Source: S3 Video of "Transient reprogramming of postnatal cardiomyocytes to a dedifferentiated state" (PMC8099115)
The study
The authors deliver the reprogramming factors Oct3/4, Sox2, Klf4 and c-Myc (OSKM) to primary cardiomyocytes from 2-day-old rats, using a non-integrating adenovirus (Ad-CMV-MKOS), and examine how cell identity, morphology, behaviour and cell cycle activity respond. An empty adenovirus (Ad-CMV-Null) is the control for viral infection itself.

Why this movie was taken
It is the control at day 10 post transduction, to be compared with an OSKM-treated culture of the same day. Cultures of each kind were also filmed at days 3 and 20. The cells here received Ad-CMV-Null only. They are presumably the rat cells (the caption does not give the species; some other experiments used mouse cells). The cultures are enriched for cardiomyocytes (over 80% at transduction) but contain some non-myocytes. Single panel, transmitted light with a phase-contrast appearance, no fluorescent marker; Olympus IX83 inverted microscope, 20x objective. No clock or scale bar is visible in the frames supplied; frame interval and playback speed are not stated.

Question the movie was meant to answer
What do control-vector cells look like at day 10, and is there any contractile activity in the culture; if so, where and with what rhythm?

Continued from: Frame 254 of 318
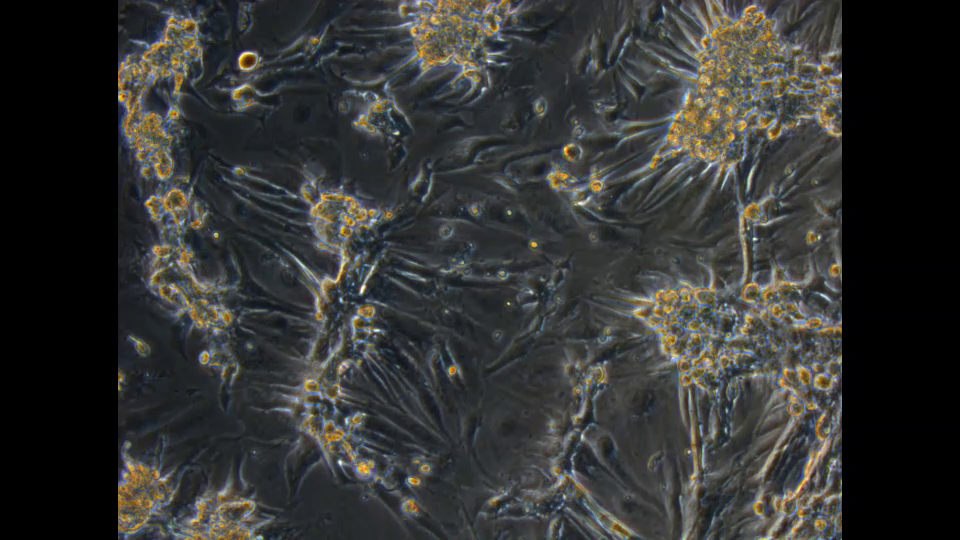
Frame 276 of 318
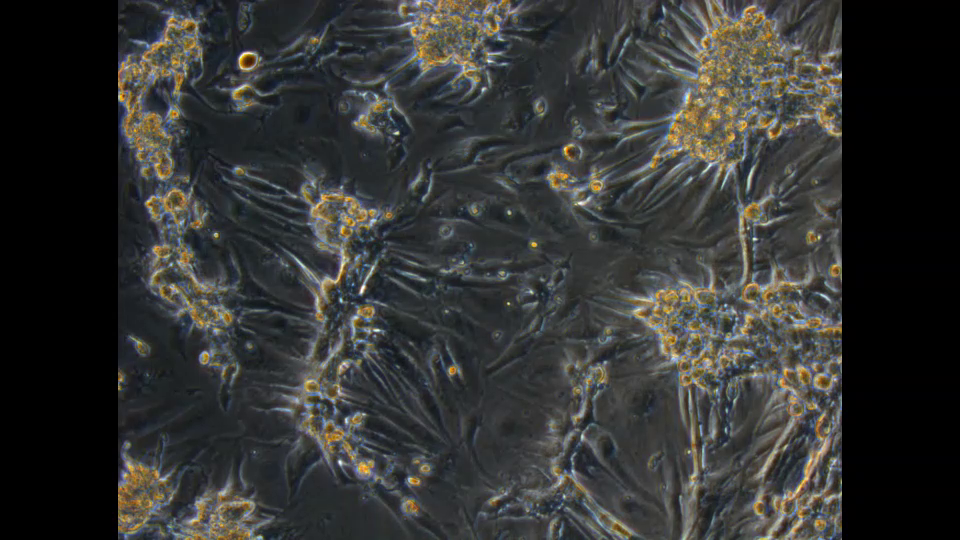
The culture relaxes from the beat at frame 254 and then contracts again. The cord-linked, central and left-hand clusters hold their shortening through about frame 260, release by frame 261 and rest until 267. A new contraction is about a third complete in the cord-linked and central clusters at frame 270 and full at 274, and the pair is still shortened at frame 276. The left-hand clusters have hardly begun at frame 270, so excitation again seems to reach them later. The gap between full contractions is about 20 frames, slightly longer than the last.

The top-edge cluster contracts at frame 267, again one image before the field, and not in between, consistent with one-to-one following.

The lower left corner clusters make no response to the beat at 254, but begin to draw inward at frame 274. They now appear to answer alternate beats, as expected if their path takes longer to recover than the rest of the culture.

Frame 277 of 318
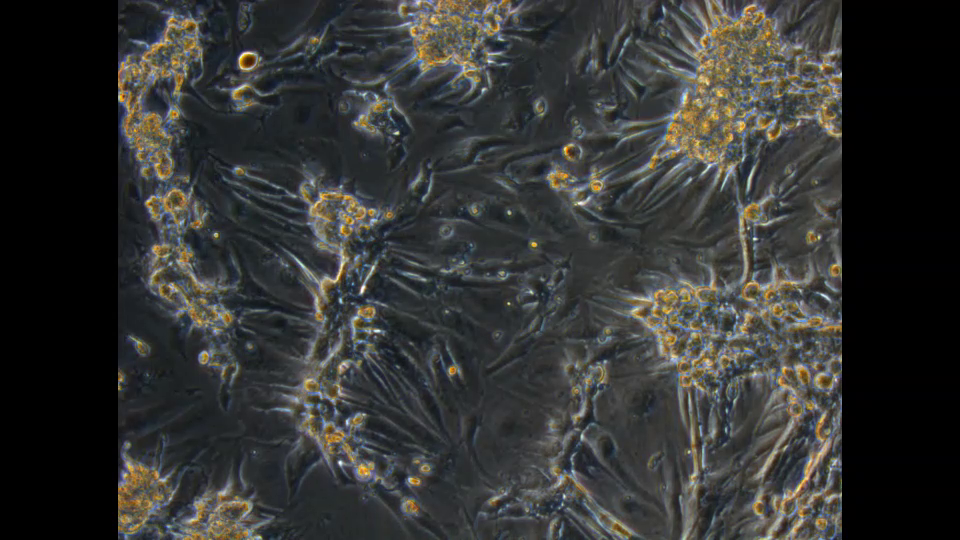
Most of the culture is releasing its contraction while the lower left corner clusters reach theirs. From frame 276 to 277 the cells along the lower cluster's upper edge move back toward the upper cluster by about a tenth of a cell diameter, and the cord begins to regain its bow. About a fifth of the stroke remains in the lower cluster and a third in the upper, so recoil is well advanced but incomplete. The central clusters are already at rest, and the left-hand cluster is part way. Calcium reuptake and elastic recoil probably act together here, and the movement cannot separate them.

The recoil looks abrupt partly because the image renews only about every third frame. It is no faster than that after frame 238.

The lower left corner clusters are fully drawn inward at this moment, about one image behind the field. Their delay is the same as in earlier beats, so when an impulse does get through to them it seems to take a similar time.

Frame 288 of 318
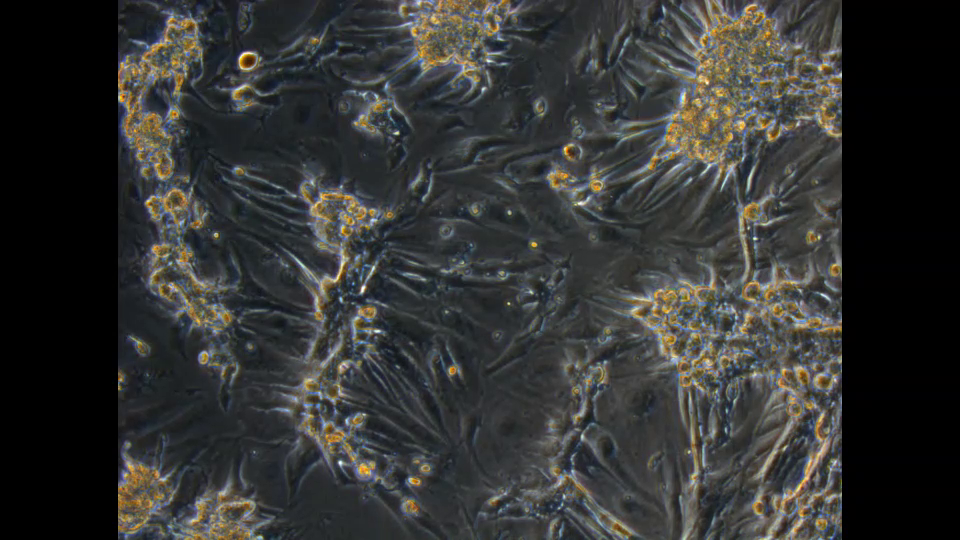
The culture pauses. By frame 280 the cord-linked, central and left-hand clusters have completed their recoil, and they keep their resting shapes through frame 288, with the cord bowed near its foot. Their myocytes have probably finished taking up calcium, and the stretched anchorages are back at resting length.

Two groups are not at rest throughout. The lower left corner clusters, still about two thirds contracted at frame 280, relax by about frame 287, so their slow release occupies most of the pause. The top-edge cluster is relaxed at frame 280 and contracts at frame 287, before anything else moves. Such a contraction has come about three frames before every field-wide beat seen to start since frame 24, so the next one is probably imminent. Whether this cluster paces the culture, or merely lies nearer a pacemaker outside the view, cannot be told from movement alone.

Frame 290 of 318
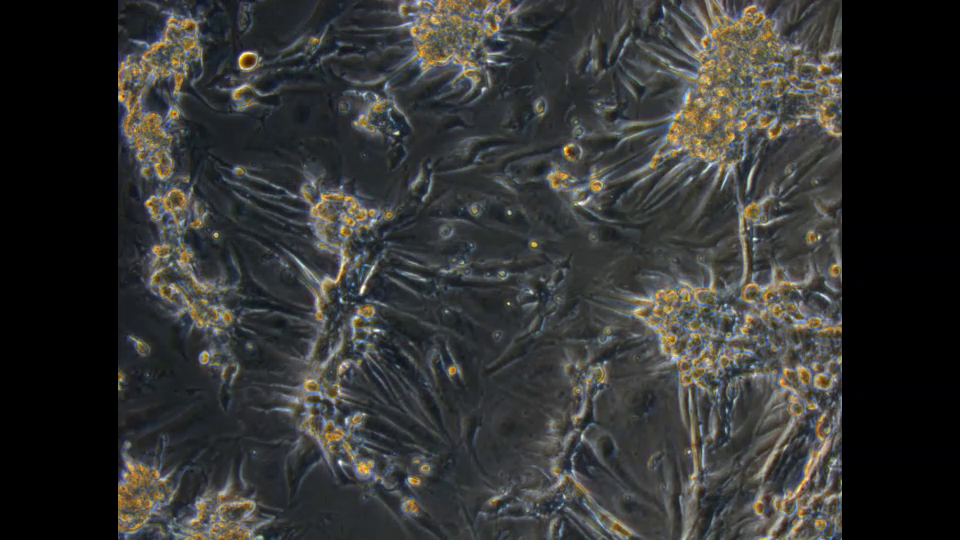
The culture contracts together again at frame 290, about three frames after the top-edge cluster. The upper cluster's left flank and the lower cluster's pointed end draw inward, the cells at the cord's foot move away from the upper cluster, and the cord straightens. The central and left-hand clusters tighten in the same step, each toward its own centre. The round cell on the cord and the isolated cells stay nearly fixed. Speed and pattern match the earlier beats, probably again reflecting calcium-triggered sarcomere shortening after a propagated impulse.

The beat follows the last full contraction by about 16 frames, in keeping with gaps of roughly 13 to 20 frames since frame 131. The pace is therefore fairly steady at its faster setting, with moderate variation, and needs no second focus to explain it.

The lower left corner clusters do not move. They relaxed only a few frames ago, and had answered the previous beat, so a missed response now would continue their alternation.

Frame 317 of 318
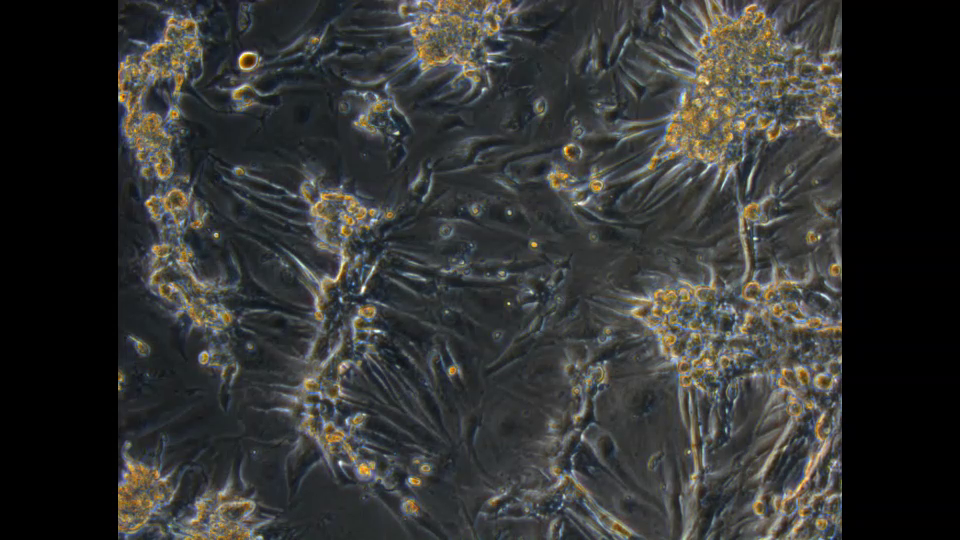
The culture relaxes from frame 290 and beats once more before the movie ends. The main clusters are at rest by frame 293. They contract again from frame 303, fully by 306, and relax by 313, a gap of about 16 frames. At frame 303 the upper, lower and central clusters are half way through their stroke while the left-hand clusters lag. The lower left corner clusters ignore the beat at 290 but answer this one, by frame 309, and are still releasing at 313. The top-edge cluster contracts at frame 300, just ahead, and is starting again at the end.

Ten days after empty-vector transduction, some cells in every major cluster, presumably cardiomyocytes, still shorten and relax, and most clusters do so together. Shared timing across still ground strongly suggests electrical coupling, which movement cannot prove. Missed beats at the culture's margins suggest that this coupling conducts imperfectly. Fanning cells keep their attachments, so beating does not visibly remodel the culture here.

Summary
After ten days with the empty vector, this culture consists of compact, multilayered clusters, probably rich in cardiomyocytes, tied by cords and anchored by fans of elongated cells that are probably mostly fibroblasts. Most clusters beat together. At each beat the cord-linked, central and left-hand clusters tighten toward their own centres, by up to about a sixth of a cell diameter, and then recoil fully. Calcium-triggered sarcomere shortening, followed by calcium reuptake and elastic recoil, would explain this, though no calcium signal was recorded.

The field is contracted at frame 1 and contracts again near frames 24, 50, 79, 105, 131, 144, 160, 176, 189, 202, 219, 238, 254, 274, 290 and 306. Gaps are a steady 26 to 27 frames up to 131, then about 13 to 20. Two groups differ. The top-edge cluster contracts about three frames before every beat from 24 onward, and five more times alone before frame 120. The lower left corner clusters follow about one image late, answering every beat up to 131 and then missing five. The architecture does not visibly change.

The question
The movie answers this largely. Control cells at day 10 form dense clusters and cords over flat, spread cells (frame 1 onward). Contractile activity is present across the field, with 17 shared contractions, each fully reversible within the film except the last release in the corner clusters. The rhythm is regular at first (frames 24, 50, 76 to 79, 102 to 105, 131) and faster, slightly uneven, afterward. Images renew only about every third frame and the frame interval is unknown, so there is no rate. Control cultures filmed at days 3 and 20 also contract across their fields, and so does the OSKM-treated culture at day 10, with fewer contractions in its film. Without known playback speeds and replicate fields, this does not show that OSKM changes the rate.

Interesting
1. The field's interval drops from 26 or 27 frames to about 16 after frame 131, while the top-edge cluster does not speed up. Its gaps average about 13 frames before and 16 after. Two-to-one block giving way to one-to-one conduction would explain this; two pacemakers locked in a changing ratio would look similar. Confidence in the pattern is high, in the mechanism moderate. Voltage imaging and pacing the top-edge cluster at set rates would test it.

2. Separate clusters contract in the same image or the next, and the cord between the linked pair is pulled from both ends, so neither is merely tugged. Coupling through the intervening layer is likely, since fibroblasts can connect cardiomyocytes electrically in other cultures (PMC3123623). Mechanical signals through the layer remain possible, because beating myocytes can be entrained by a mechanical probe (PMC5797104). Fast calcium imaging, a gap-junction blocker and connexin 43 staining would help.

3. The lower left corner clusters miss the beats at 144, 189, 219, 254 and 290, all after the faster pace began. A slow recovery along their path, or in their own myocytes, would explain it. Confidence in the missed beats is high, in the cause moderate. Mapping calcium along the route into them, at slow and fast pacing, would show where the impulse stops.

